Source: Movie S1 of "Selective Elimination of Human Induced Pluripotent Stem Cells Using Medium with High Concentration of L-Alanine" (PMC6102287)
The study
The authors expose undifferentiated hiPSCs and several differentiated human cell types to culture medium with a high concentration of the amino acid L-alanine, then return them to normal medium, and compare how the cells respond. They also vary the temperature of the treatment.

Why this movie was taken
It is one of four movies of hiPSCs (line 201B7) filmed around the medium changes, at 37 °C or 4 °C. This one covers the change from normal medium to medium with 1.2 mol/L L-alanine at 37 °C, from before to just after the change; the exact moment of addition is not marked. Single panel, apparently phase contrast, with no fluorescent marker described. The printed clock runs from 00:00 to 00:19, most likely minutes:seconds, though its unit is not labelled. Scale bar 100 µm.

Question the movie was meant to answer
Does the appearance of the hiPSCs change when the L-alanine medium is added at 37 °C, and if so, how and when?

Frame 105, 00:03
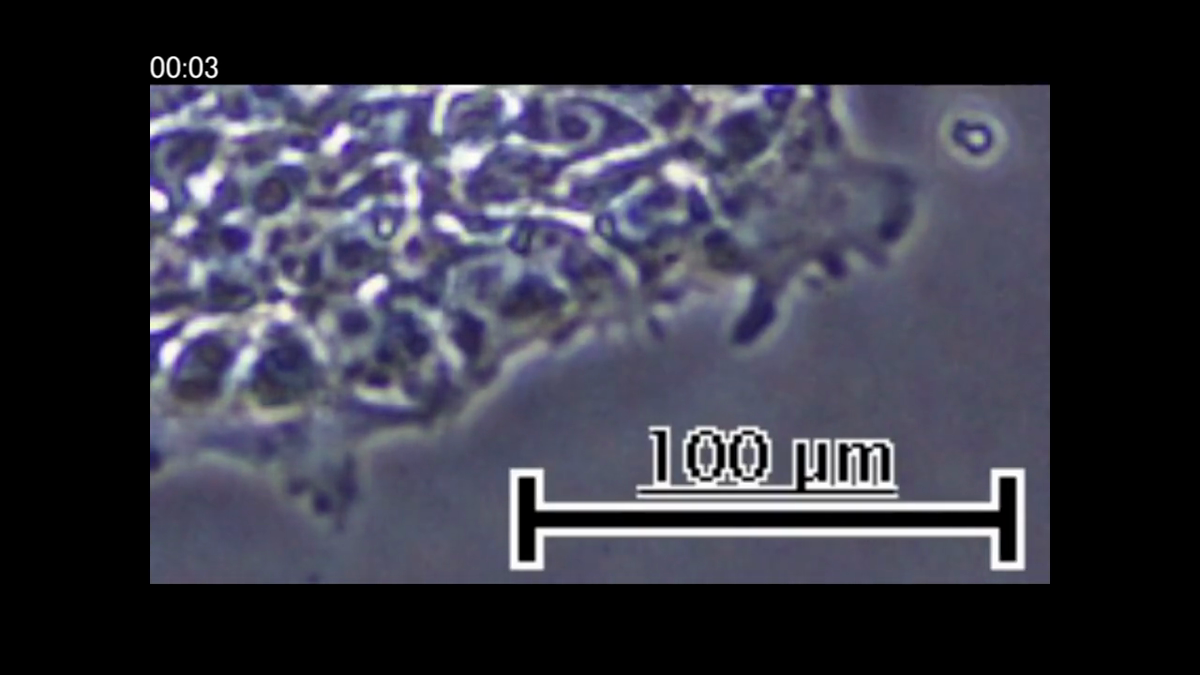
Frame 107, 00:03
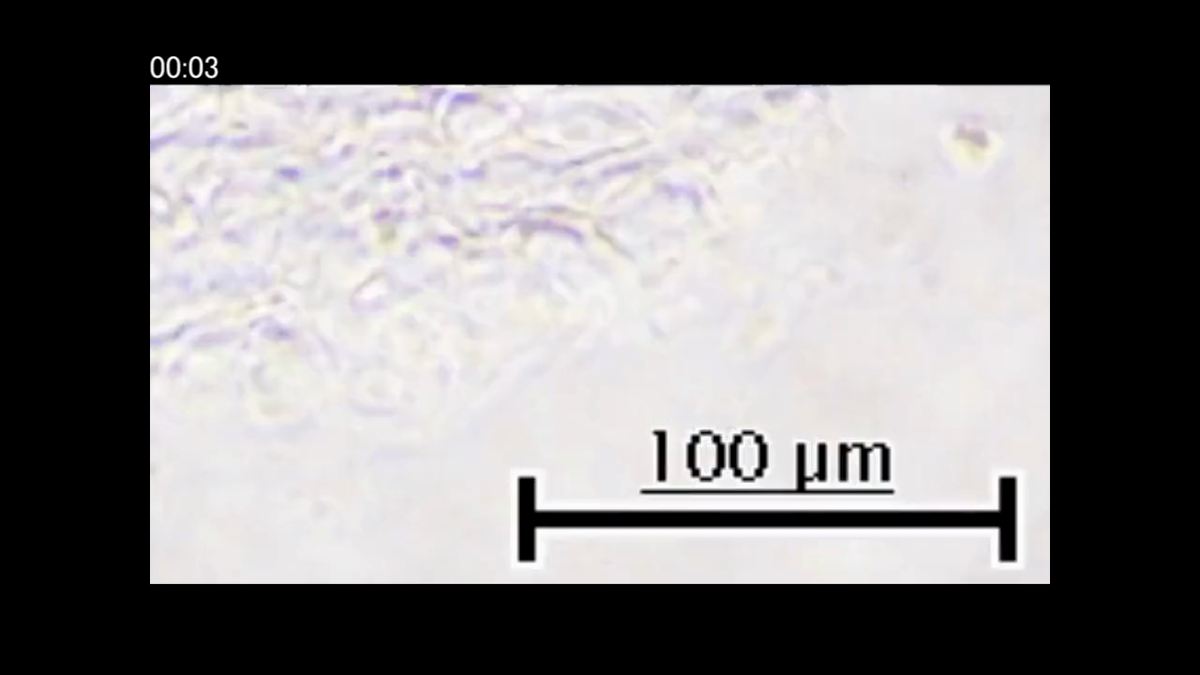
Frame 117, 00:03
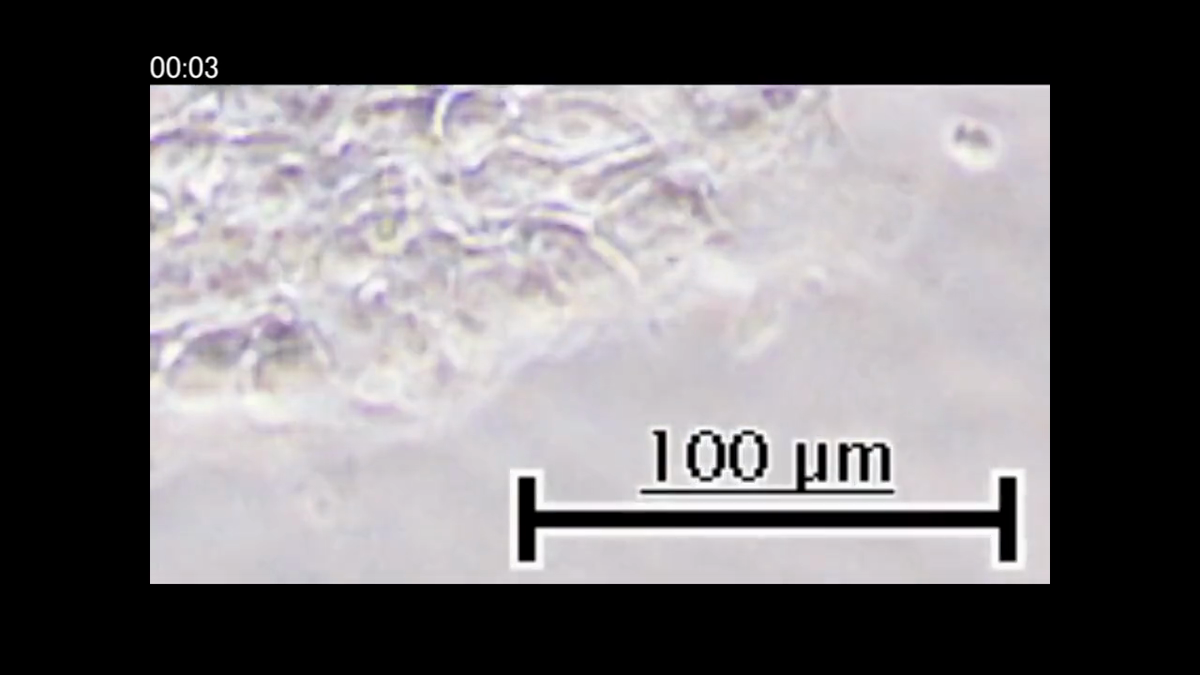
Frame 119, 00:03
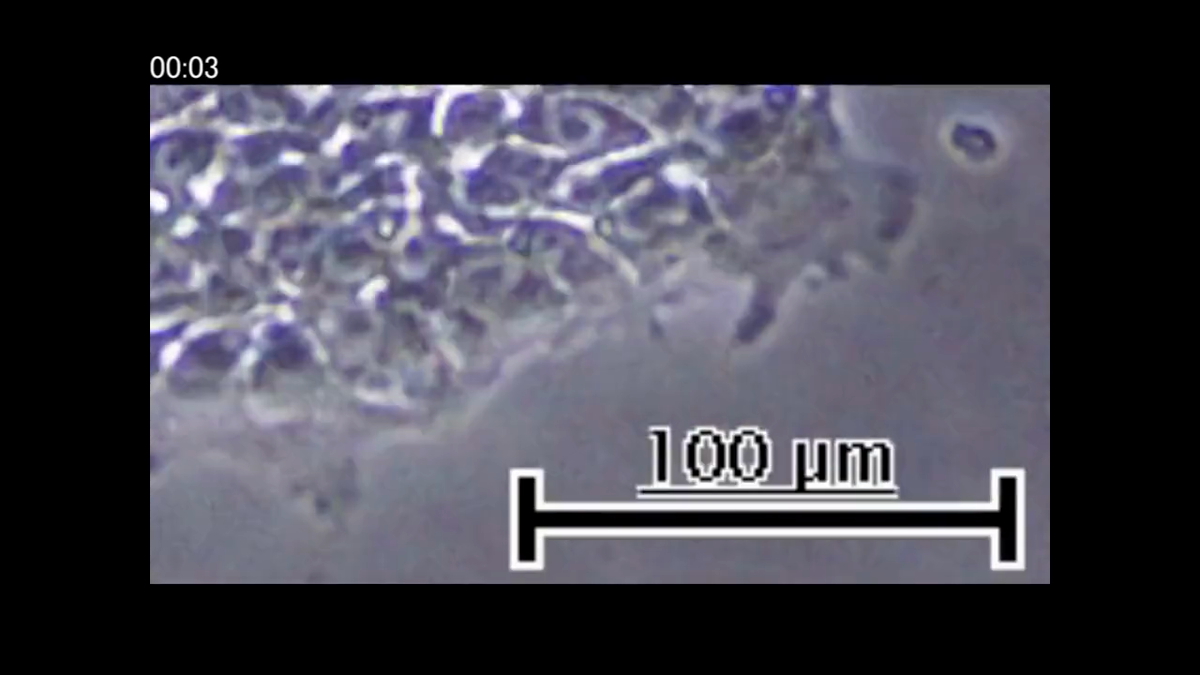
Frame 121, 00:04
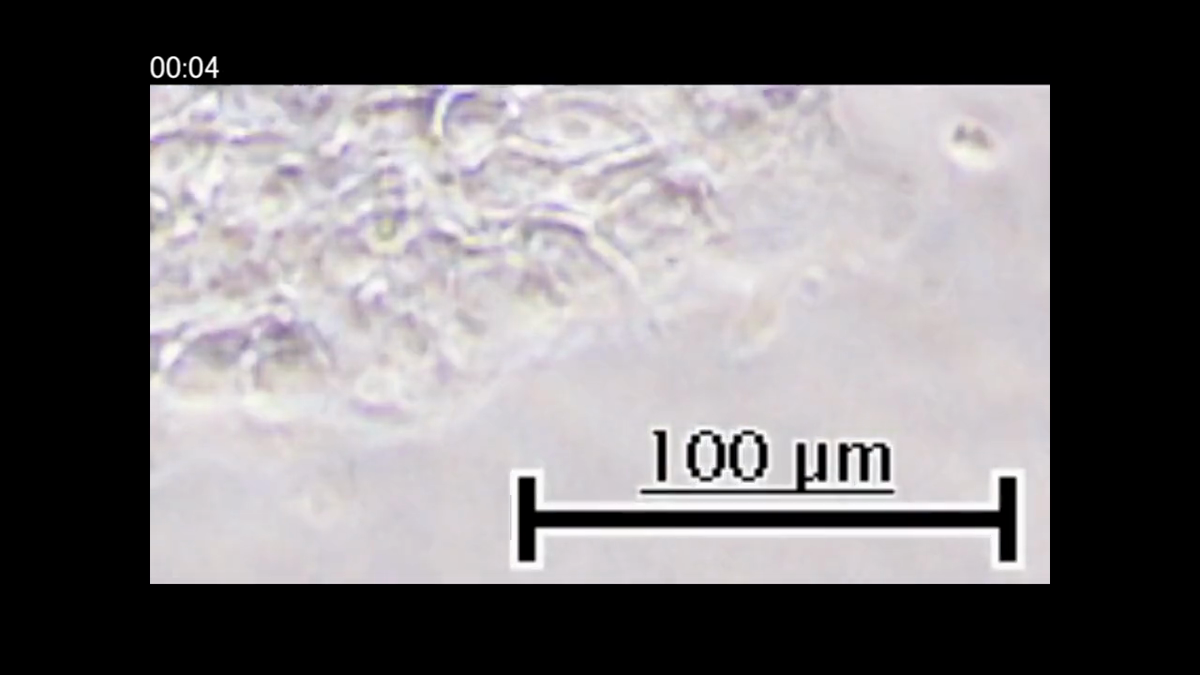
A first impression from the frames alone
A curved contour appears in the interior during the fades and lies where a bright diagonal strip later opens. At frame 105 this place holds compact dark bodies without a clear long arc. At frames 123, 127 and 137, a curved contour and slim dark bodies are visible there, and they persist after the fades. By frames 291 to 342 bright diagonal strips and a grey wedge occupy the same place. The contour precedes the first clear graininess of the lamella at frame 157. One reading is that two neighbours began to part, or one cell to fold, as soon as L-alanine arrived, marking a cleft that widened later. This would place the adherent colony's first response inside the fades. Slight refocusing after the medium change is a serious alternative.

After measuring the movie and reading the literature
The "new" cell contour was already there
A curved line between stem cells that seemed to appear when alanine medium arrived was already visible in the first frame; it only became sharper at the medium change, and a few seconds later a bright strip developed beside it as the whole colony shrank.

What cannot be tested comes first. There is no alanine-free medium change, focus series or junction marker, so the cause of any change at the moment of exchange remains inference. Whether the contour is new can be tested, and it is not.

The curved line is visible in all four pre-change frames inspected (1, 55, 95, 105). Its straightened profile is nearly the same at frames 105 and 137 (correlation 0.967), and it stands out among 300 displaced paths about equally at frames 1, 105 and 137 (p 0.057, 0.047, 0.043). This meets the reader's own condition for refutation.

What does happen is a sharpening. The dark border beside the line deepens from frame 105 to 137, and this patch changes more than about 97% of patches. At the same step one debris particle off the colony turns dark over an unchanged background, and the steady picture begins to drift. I favour altered optics, at about 55%. Against that, another patch does not sharpen, and a uniform optical kernel explains only 22% of the change. The first second of real shrinkage is a close rival, at about 40%.

The link to the later strip is not special to this contour. Of 50 late bright patches in the main movie, 41 overlap pixels already bright before alanine, and 45 of 49 do so in the 4 °C movie; 6 and 3 have no overlap. Pre-change brightness alone locates late strips well (AUC 0.937; shifted controls below 0.5). At the chosen place, the strip follows only the upper half of the line, its crest moves about 1.3 µm, and its width does not grow.

A last test weakened part of my case. Among pixels of equal initial brightness, change during the fades does predict later strips: 0.666 in the main movie, where change before alanine already scores 0.628, and 0.74-0.77 in the 4 °C movie, against 0.584 before. Shrinkage may therefore begin within the fades, at least in the 4 °C movie, although optics could act on the same edges.

The ordinary reading is that cells outlined by existing boundaries shrink osmotically and bright strips develop mostly along those boundaries. This rests on two colonies, one per temperature. The source reports shrinkage at both temperatures, and Fig. 4B shows the strips without comment. Immediate hypertonic shrinkage is known in other adherent cells. The contour does not show a new cleft.

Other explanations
(a) First second of real osmotic shrinkage sharpening an existing boundary: about 40%, raised after the last test. For: the local excess above; matched on initial brightness, change 105-137 predicts late strips with AUC 0.666 (0.577 at 127), and in S3 0.740 at frame 114 and 0.769 at 134. Against: in the main movie the change from frame 1 to 105, before any alanine, scores 0.628 on the same measure, so 0.666 is barely above baseline (S3: 0.584, so S3 is clearly above). The matched AUCs have no confidence interval. (b) A NEW cleft or fold starting in the fades: about 5%. Against: present at frame 1. Brightness at frame 105 alone locates strips with AUC 0.937 (shifted null 0.42-0.485); adding the change to 137 gives 0.940, the change alone 0.553. Note the unmatched test understates the change, because bright places have little room to brighten. (c) Brightness alone: insufficient, since the sharper form persists in normally exposed frames 137-157. (d) Noise: excluded by 0.993 for frame 1 vs 105.

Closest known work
Nearest: PMC6102287 (opened), same movie, reports overall shrinkage. PMC10579240 (opened in passages): adherent C2C12 cells shrink immediately in 500 mOsm medium and continue for about 116 s; other cells, milder dose, no colony boundaries. PMC8691603 (opened in passages): 200 mM mannitol transiently reduces NRK-52E cell area at 0.25-0.5 h; reduced cell-cell contact is inferred by its authors. PMC5582871 (opened in passages): phase contrast between cell and medium depends on medium refractive index; iodixanol, not alanine. PMC9741450 (listing only): osmotic pressure can crack renal epithelial integrity. Left as new: only an unproven sub-second timing and the uncommented placement of strips on existing boundaries, which shrinkage would predict.

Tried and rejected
Change in the fades as a predictor of strips: near chance unmatched in the main movie (0.52-0.57; newly bright pixels only, 0.451 at 127 within null, 0.553 at 137 just above null 0.417-0.542) but 0.60-0.66 in S3, above its null; so I withdraw the claim that it carries no information. Strip as a steadily widening cleft: half-height width does not grow. One uniform optical kernel: only 22% explained, so not accepted as a full account. One script failed on a library argument and was rerun. Eight literature searches gave no paper on hiPSC boundaries within seconds of hypertonic medium; search covers titles and abstracts only.

